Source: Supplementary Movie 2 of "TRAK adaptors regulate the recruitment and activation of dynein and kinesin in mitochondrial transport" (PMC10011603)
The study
The authors rebuild mitochondrial transport machinery in vitro from purified proteins, without cells or mitochondria, and use single-molecule fluorescence imaging to test how the adaptors TRAK1 and TRAK2 work with the microtubule motors kinesin-1 and dynein-dynactin.

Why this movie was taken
It is part of the kinesin-1 experiments, with and without MAP7, a microtubule-associated protein that acts as a kinesin-1 cofactor. Two-colour TIRF imaging shows full-length human kinesin-1 heavy chain (KIF5B) labelled with LD655 (cyan) and human TRAK fragments (residues 1-360, N-terminal coiled coil) labelled with LD555 (red); overlapping signals appear whitish. Not every kinesin carries dye. Microtubules are fixed to the glass; no separate colour is described for them. Four panels: top row TRAK1 1-360, bottom row TRAK2 1-360; left column 0 nM MAP7, right column 50 nM MAP7. Exposure 250 ms; the printed clock runs from 0.0 to 74.5 s over 150 frames (about 0.5 s per frame). Scale bar 5 µm.

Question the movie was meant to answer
How do kinesin-1 and each TRAK adaptor behave on microtubules, separately or together, with and without MAP7?

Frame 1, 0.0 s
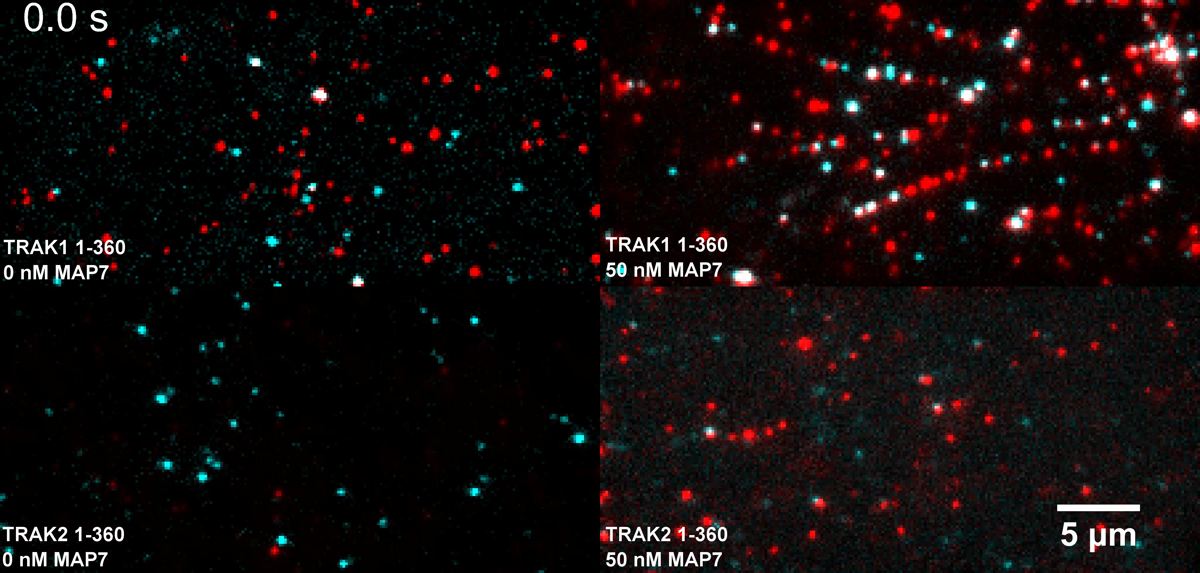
Kinesin-1 (KIF5B) is a dimeric motor that walks toward microtubule plus ends and, without cargo, tends to fold into an autoinhibited state. In cells, TRAK adaptors link it to Miro on mitochondria. Here only their N-terminal coiled coil is present, so the assay isolates the motor-adaptor partnership from any cargo. MAP7 binds both the microtubule and the kinesin stalk, and in other work it recruits kinesin-1 to the lattice. The comparison asks whether each TRAK travels with kinesin, and whether MAP7 changes that.

At the start, TRAK1 with MAP7 is the most heavily loaded condition: TRAK1 molecules line up in rows that trace the otherwise unseen microtubules, and many coincide with kinesin, as expected for complexes. Without MAP7, TRAK1 and kinesin are sparser and mostly separate, with a few coincident spots. TRAK2 without MAP7 is barely detectable, although kinesin is present; with MAP7, TRAK2 appears as scattered spots and a short row, few overlapping kinesin. TRAK-only spots may carry undyed kinesin or be TRAK bound directly to the lattice or glass. Panel contrast may differ, so brightness is a weak guide to amount, and a single frame cannot show which molecules are walking.

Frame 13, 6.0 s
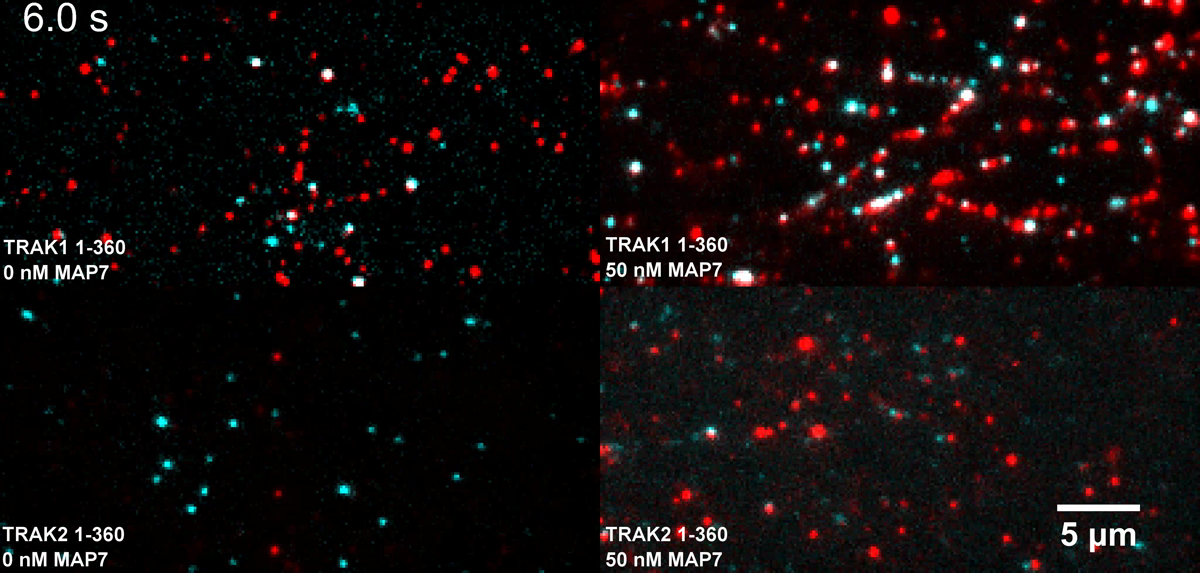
Kinesin-1 is already moving TRAK2 over long distances when MAP7 is present. Many TRAK2 spots travel in directed runs on several tracks and in both directions; one covers about 7.7 µm in 6 s, near 1.3 µm/s. Most show no dyed kinesin, so undyed motors are the probable carriers, but one TRAK2-kinesin pair has begun moving together by 4 s, supporting a real complex. Kinesin sits slightly ahead in that pair, as expected if the two dyes are exposed in turn. Kinesin also walks without detectable TRAK2: without MAP7, a lone motor covers roughly 2 µm between 2 and 6 s, slowing as it goes. So at least some kinesins are not autoinhibited, and TRAK2 is not required for stepping.

With TRAK1 but no MAP7, a kinesin walks about 1.3 µm in 4 s and stalls. TRAK1 overlaps it only intermittently until it joins the stalled motor at 4.5-6 s, so this is not shared transport. Another TRAK1 spot advances about 2.5 µm without dyed kinesin. With MAP7, TRAK1 and kinesin stream along many tracks, typically near 0.8 µm/s. A few bright co-labelled spots never move and may be stuck or clustered proteins.

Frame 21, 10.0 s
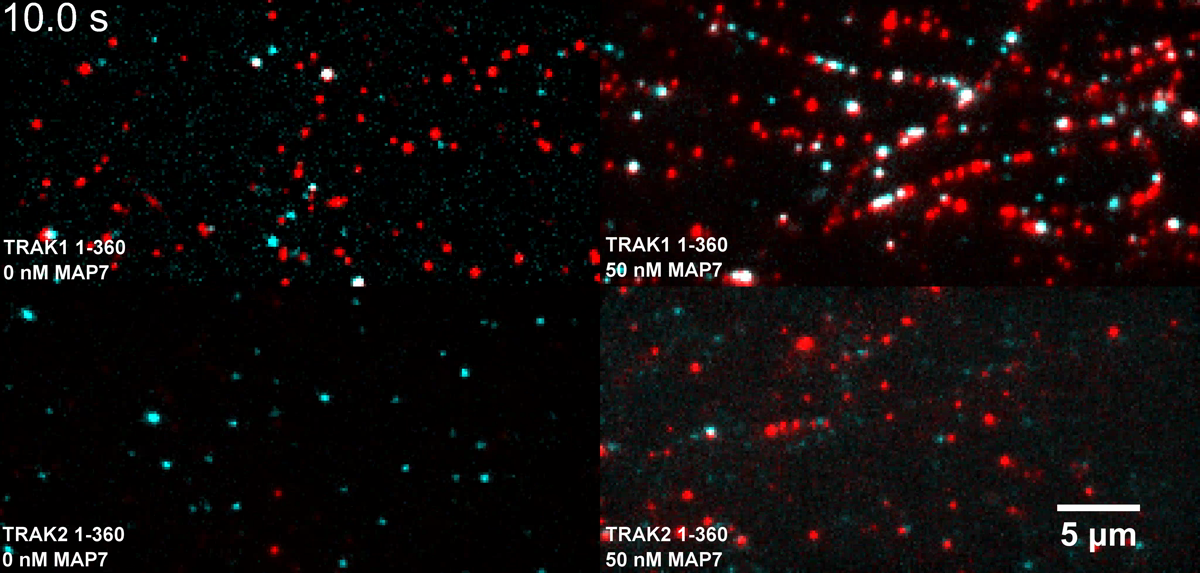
Kinesin-1 now clearly travels with TRAK2 when MAP7 is present: one pair covers about 4.4 µm between 6 and 10 s, near 1.1 µm/s, with both signals in step. Another TRAK2 spot travels 5 µm in 4 s without clear dyed kinesin. The short TRAK2 row beside this traffic persists, shifting less than 1 µm. Without MAP7, TRAK2 still does not visibly accompany kinesin; motors come and go and one bright motor barely creeps.

TRAK1 needs no MAP7 for transport. A newly arrived TRAK1-kinesin complex covers about 2 µm between 8 and 10 s, with both proteins advancing together. Another co-labelled spot, bright at 6.0 s, loses its kinesin signal half a second later and is largely gone, most simply because the complex came apart or detached.

With MAP7, a compact TRAK1 group advances about 2 µm in 4 s as the track around it fills into a row, and the upper track, where kinesin was spaced out alone, gains a file of TRAK1. Many of these molecules show no labelled kinesin, but directed motion implies a motor, probably undyed kinesin-1. Other TRAK1 and kinesin runs there reach about 1.2 µm/s, so the group's slower progress is local, perhaps crowding.

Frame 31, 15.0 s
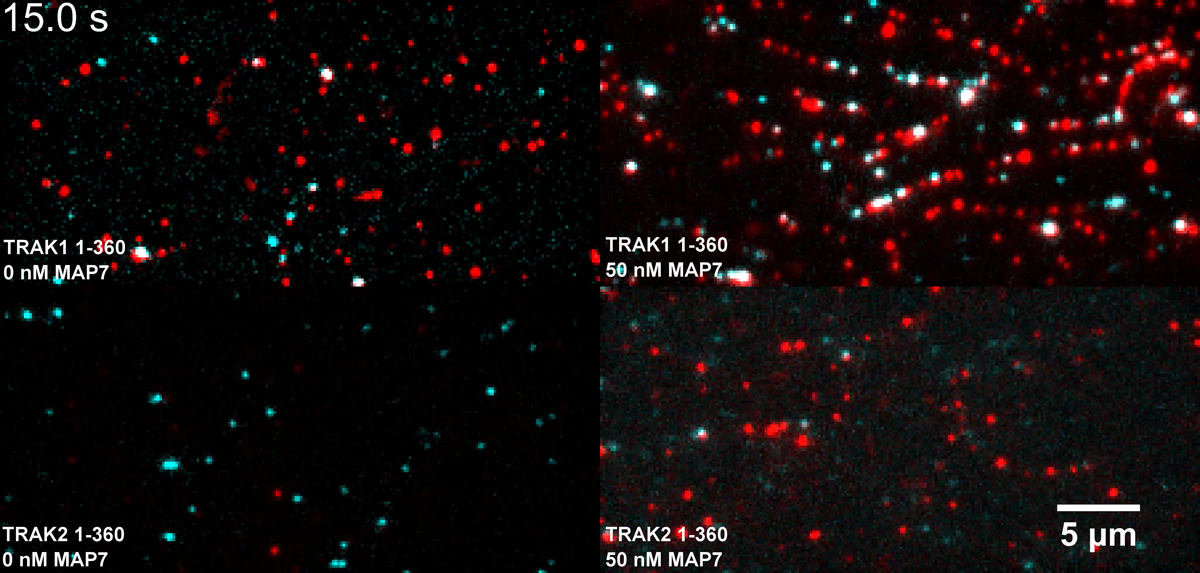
Kinesin-1 carries TRAK1 on a long processive run without MAP7. One complex stays co-labelled for about 5.5 µm, near 1.2 µm/s, before stalling at about 14.5 s. That is strong evidence for a stable motor-adaptor complex, and it shows that MAP7 is not needed for long runs.

With MAP7, TRAK1 and kinesin move on many tracks at speeds that span the same range, mostly 0.6-1.1 µm/s. One bright spot on the middle track advances about 2.5 µm, and a group on the right-hand curved track moves about 2 µm as its trailing row clears. These are at the slow end, so they probably reflect crowding on their own tracks more than a general brake by MAP7. The upper curved track meanwhile fills into a continuous file.

TRAK2 with MAP7 keeps running fast: one spot covers about 5 µm in 5 s and another nearly 5 µm in 4 s the opposite way, mostly without dyed kinesin. The short TRAK2 row shifts little. Without MAP7, kinesin still walks without detectable TRAK2; one motor covers about 2 µm, and the bright creeping one gains about 1 µm while dimming.

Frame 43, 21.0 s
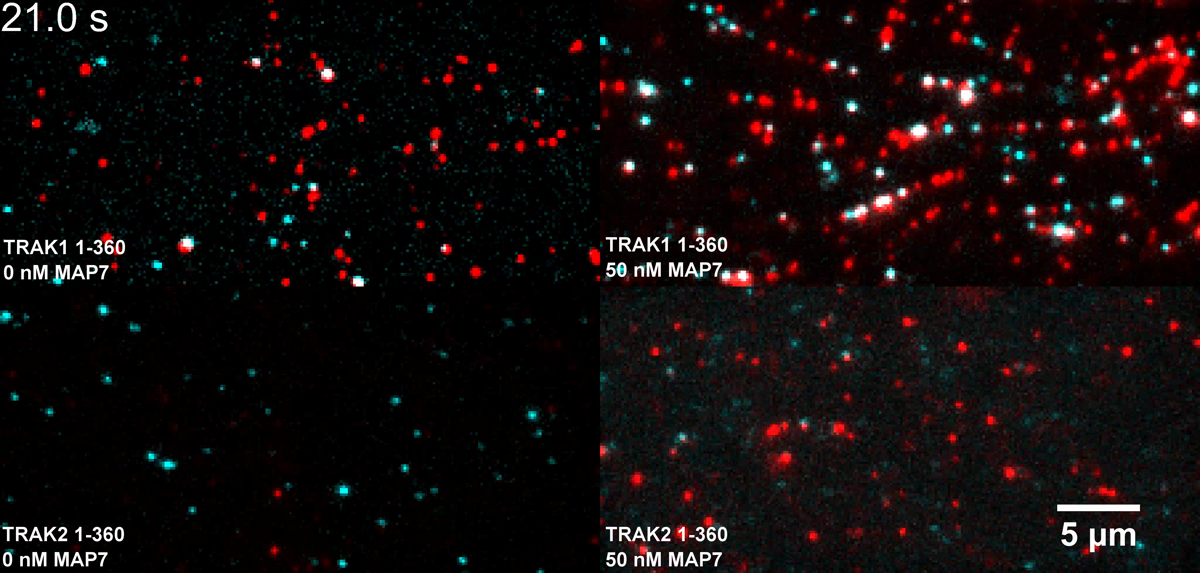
Kinesin-1 with TRAK1 changes speed in mid-journey. Without MAP7, the complex that ran near 1.2 µm/s waits briefly near 15 s, then advances about 3 µm by 21 s, only about 0.5 µm/s. A single complex can therefore switch between fast and slow stepping, through a change in its motors or an obstruction on its track. A dimmer TRAK1-kinesin complex on another microtubule covers about 4.4 µm in the same 6 s. With MAP7, a compact TRAK1 group covers about 3 µm, so slow movers occur in both conditions. One TRAK1 file there bunches up while its front stays put, probably at a microtubule end or obstacle.

Without MAP7, TRAK1 lacking visible kinesin shuttles back and forth, once smearing over about 2 µm in a single exposure, as expected for diffusion along the lattice. In other work TRAK1 needed its C-terminus to bind microtubules (PMC7305210), and that region is absent here, so weakly bound undyed kinesin may be the tether.

TRAK2 with MAP7 again makes long runs, one of nearly 7 µm in 6 s. Without MAP7, two kinesins each travel nearly 3 µm without detectable TRAK2, while the bright creeping motor has stopped.

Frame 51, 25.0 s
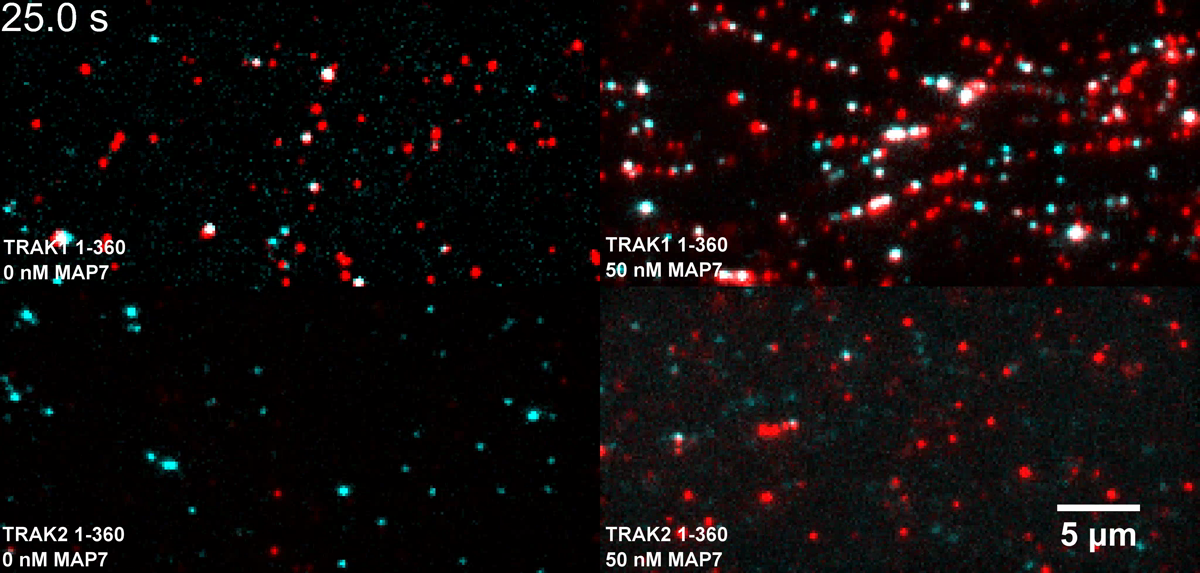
Kinesin-1 continues to carry TRAK2 when MAP7 is present. One TRAK2 spot travels about 5 µm in 4 s, near 1.3 µm/s, and another closes about 2 µm on the short row in 2 s, then slows as it joins and the row contracts. So the row is fed partly by transport. Most of these spots show no dyed kinesin, so undyed motors are the likely carriers, although at least one slower TRAK2 spot has a kinesin signal moving with it. Without MAP7, two motors walk roughly 1.5 µm with no detectable TRAK2. MAP7 therefore probably helps TRAK2-kinesin complexes load onto microtubules.

TRAK1 continues without MAP7: the known complex advances another 1.5 µm, while a new one, first dominated by kinesin signal, covers nearly 2 µm in 1.5 s once both labels show. With MAP7, a TRAK1 file briefly bridges two bright clusters and clears, while another file stays bunched behind a fixed front, consistent with an end or obstacle.

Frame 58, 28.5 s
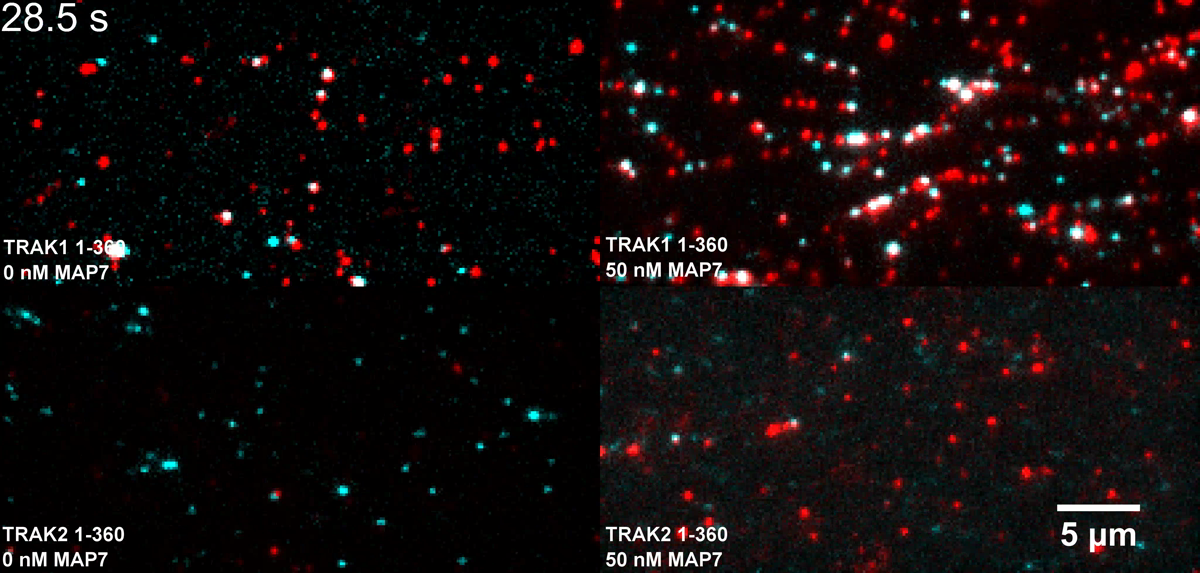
Kinesin-1 keeps carrying TRAK2 on steady runs with MAP7. One TRAK2 spot moves about 4.7 µm in 3.5 s, near 1.3 µm/s without pausing, and another covers roughly 4 µm well away from the short row. Neither shows dyed kinesin, so undyed motors are the probable carriers. These speeds match TRAK1's faster runs, so a loaded TRAK2 complex can be just as motile; scarcity at loading may be the main limit without MAP7. There, TRAK2 shows no comparable run. One stationary TRAK2 spot now overlaps kinesin, possibly by chance, and another TRAK2, newly bound at about 26 s, shifts back and forth along one line, suggesting that it slides along a microtubule without directed stepping.

Without MAP7, a bright TRAK1-kinesin complex advances about 2.5 µm in 2 s, then slows, while the slower known complex gains another 1.2 µm. With MAP7, a large co-labelled TRAK1 cluster and a TRAK1-dominated group on another track travel about 2.5 µm in opposite directions, as expected if those microtubules have opposite polarities. Kinesin with little visible TRAK1 also walks there, so not every moving motor carries detectable adaptor.

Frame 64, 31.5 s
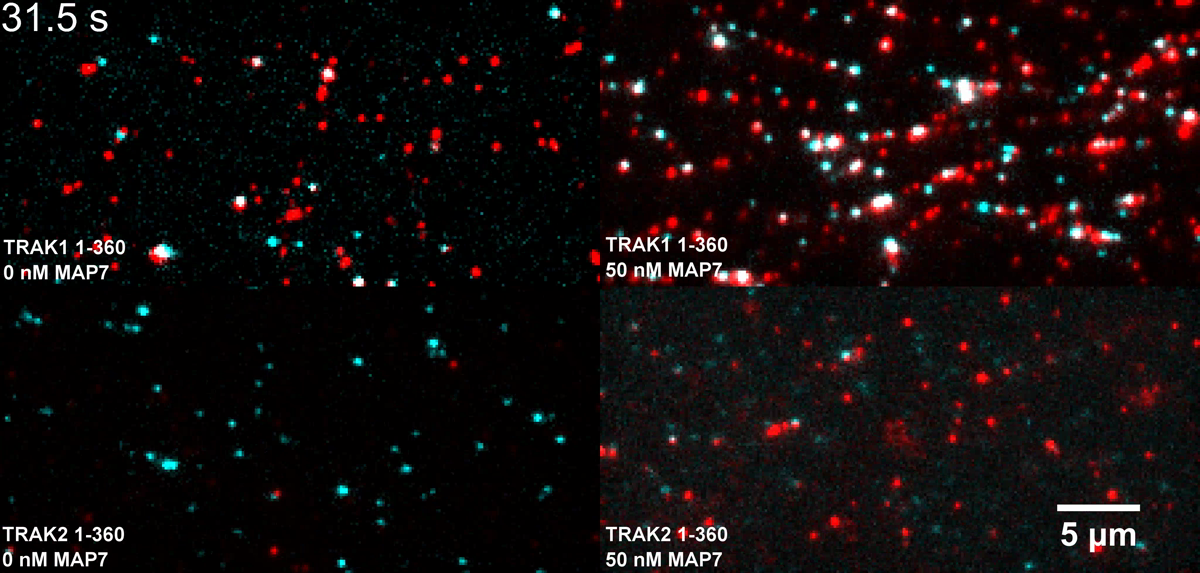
Kinesin-1 keeps carrying TRAK2 long distances when MAP7 is present. One TRAK2 spot runs about 3.4 µm in 3 s, slightly above 1 µm/s, without visible kinesin, so an undyed motor is the likely carrier. Such runs have been frequent with MAP7 from the start, which supports the idea that loading, more than stepping, limits TRAK2 transport. Without MAP7, a kinesin walks about 2 µm with no detectable TRAK2.

TRAK1-kinesin complexes without MAP7 show different speeds. On one microtubule the large complex covers about 2.4 µm, near 0.8 µm/s, while the long-followed one ahead manages about 1.3 µm in the same 3 s. Both had run faster before reaching the same stretch, so the track there probably matters. On another microtubule, a third complex runs nearly 4 µm at about 1.3 µm/s. With MAP7, a compact TRAK1 group on the right-hand track gains about 2 µm in 2 s, while the large co-labelled cluster creeps 1.6 µm the other way and loosens. Both conditions thus contain fast and slow movers, so MAP7 does not impose one speed; the cluster's slowness may reflect crowding or several motors sharing a load. Nearby, other bright clusters hardly move, probably blocked or stuck.

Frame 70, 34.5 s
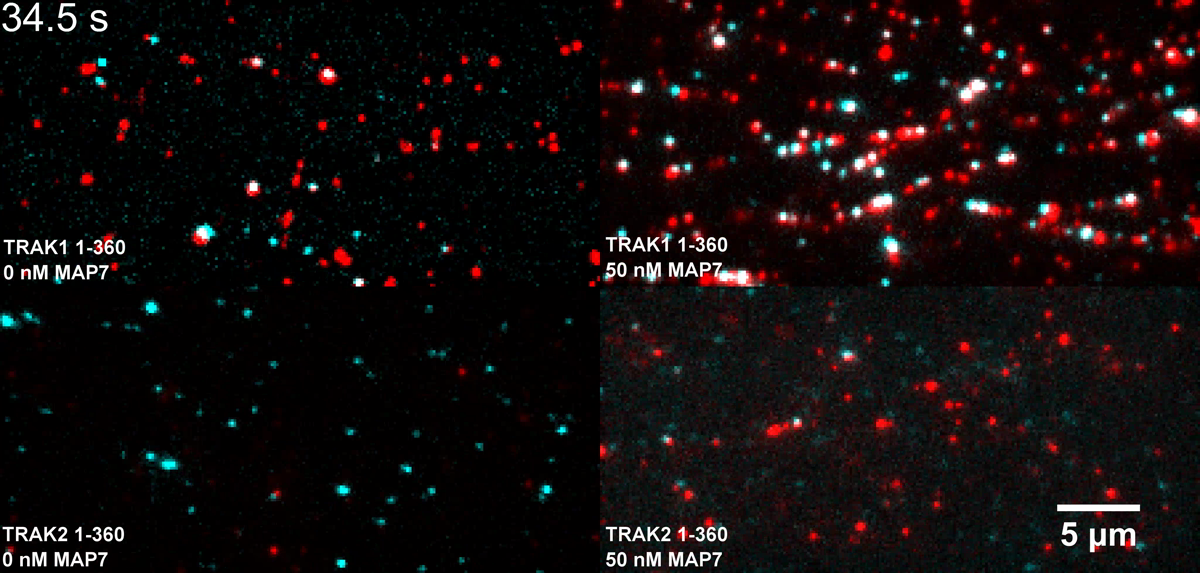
Kinesin-1 with MAP7 is still moving TRAK2 at full speed, and some of the cargo is larger than single spots. Several TRAK2 spots run 3-4 µm in 3 s, at 1.0-1.3 µm/s. A much brighter TRAK2 group lands at about 32 s, glides roughly 1.7 µm in 1.5 s, then abruptly loses most of its signal, probably because much of it detached. None shows clear dyed kinesin. Without MAP7, one motor walks about 1.5 µm with no visible TRAK2.

The two TRAK1-kinesin complexes on one microtubule without MAP7 keep their own speeds, about 2.9 and 1.2 µm in 3 s. Both entered this track near 1.2 µm/s and slowed along the same stretch, but by different amounts. So the track may slow them, while motor number or composition sets how much.

With MAP7, a TRAK1 group runs about 3 µm along the middle track and collapses into a compact, co-labelled spot where kinesin was already waiting. Both may be held at a microtubule end or crossing. The large co-labelled cluster nearby moves about 2 µm the opposite way while breaking into a string of spots, suggesting separate complexes rather than one aggregate.

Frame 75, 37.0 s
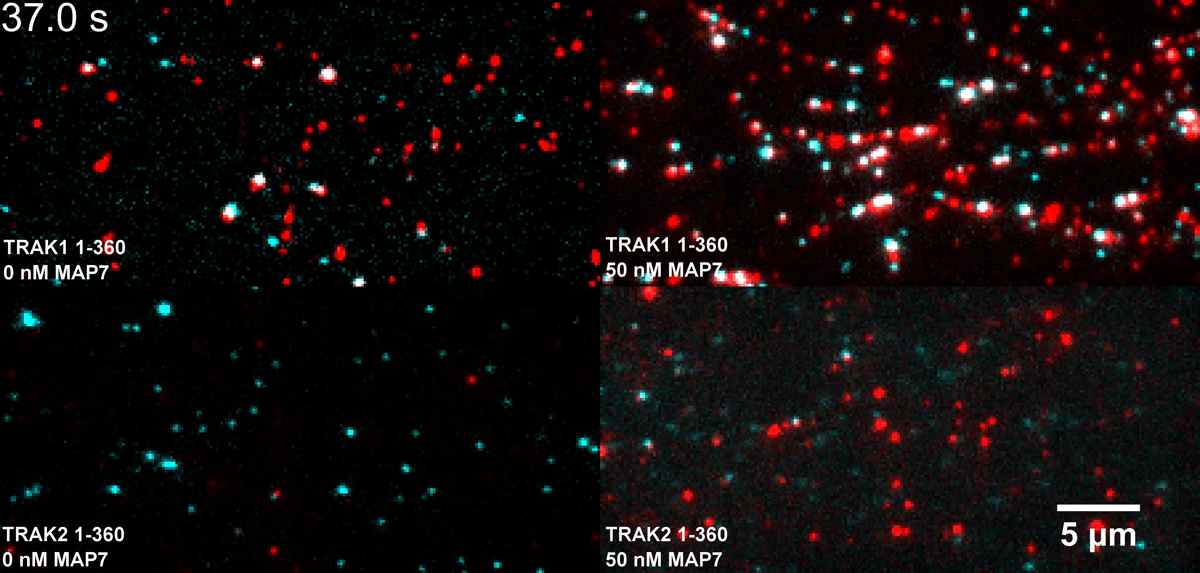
Kinesin-1 with MAP7 carries TRAK2 in both directions, as it has throughout and as expected for microtubules of opposite polarity. One TRAK2 spot covers about 3 µm in 2.5 s, near 1.2 µm/s, while another, on a separate path, moves about 2 µm the opposite way, neither with clear dyed kinesin. A third has a kinesin signal advancing with it, about 1.8 µm in 1.5 s, so labelled TRAK2-kinesin pairs also move at this speed. Without MAP7, a kinesin walks a further 1.6 µm with no detectable TRAK2, so the contrast in TRAK2 transport between conditions holds.

With MAP7, several TRAK1-kinesin complexes travel as a convoy along one track, the leader covering nearly 3 µm and the followers about 1.5-2 µm. Their spacing changes, so they probably step independently. On the curved track below, a co-labelled spot remains in place, a sign that stalling is local.

Without MAP7, the large TRAK1 complex advances 2 µm, still near 0.8 µm/s, but the slower one ahead gains only about 0.5 µm. Track obstacles or pauses probably add to differences between the complexes.

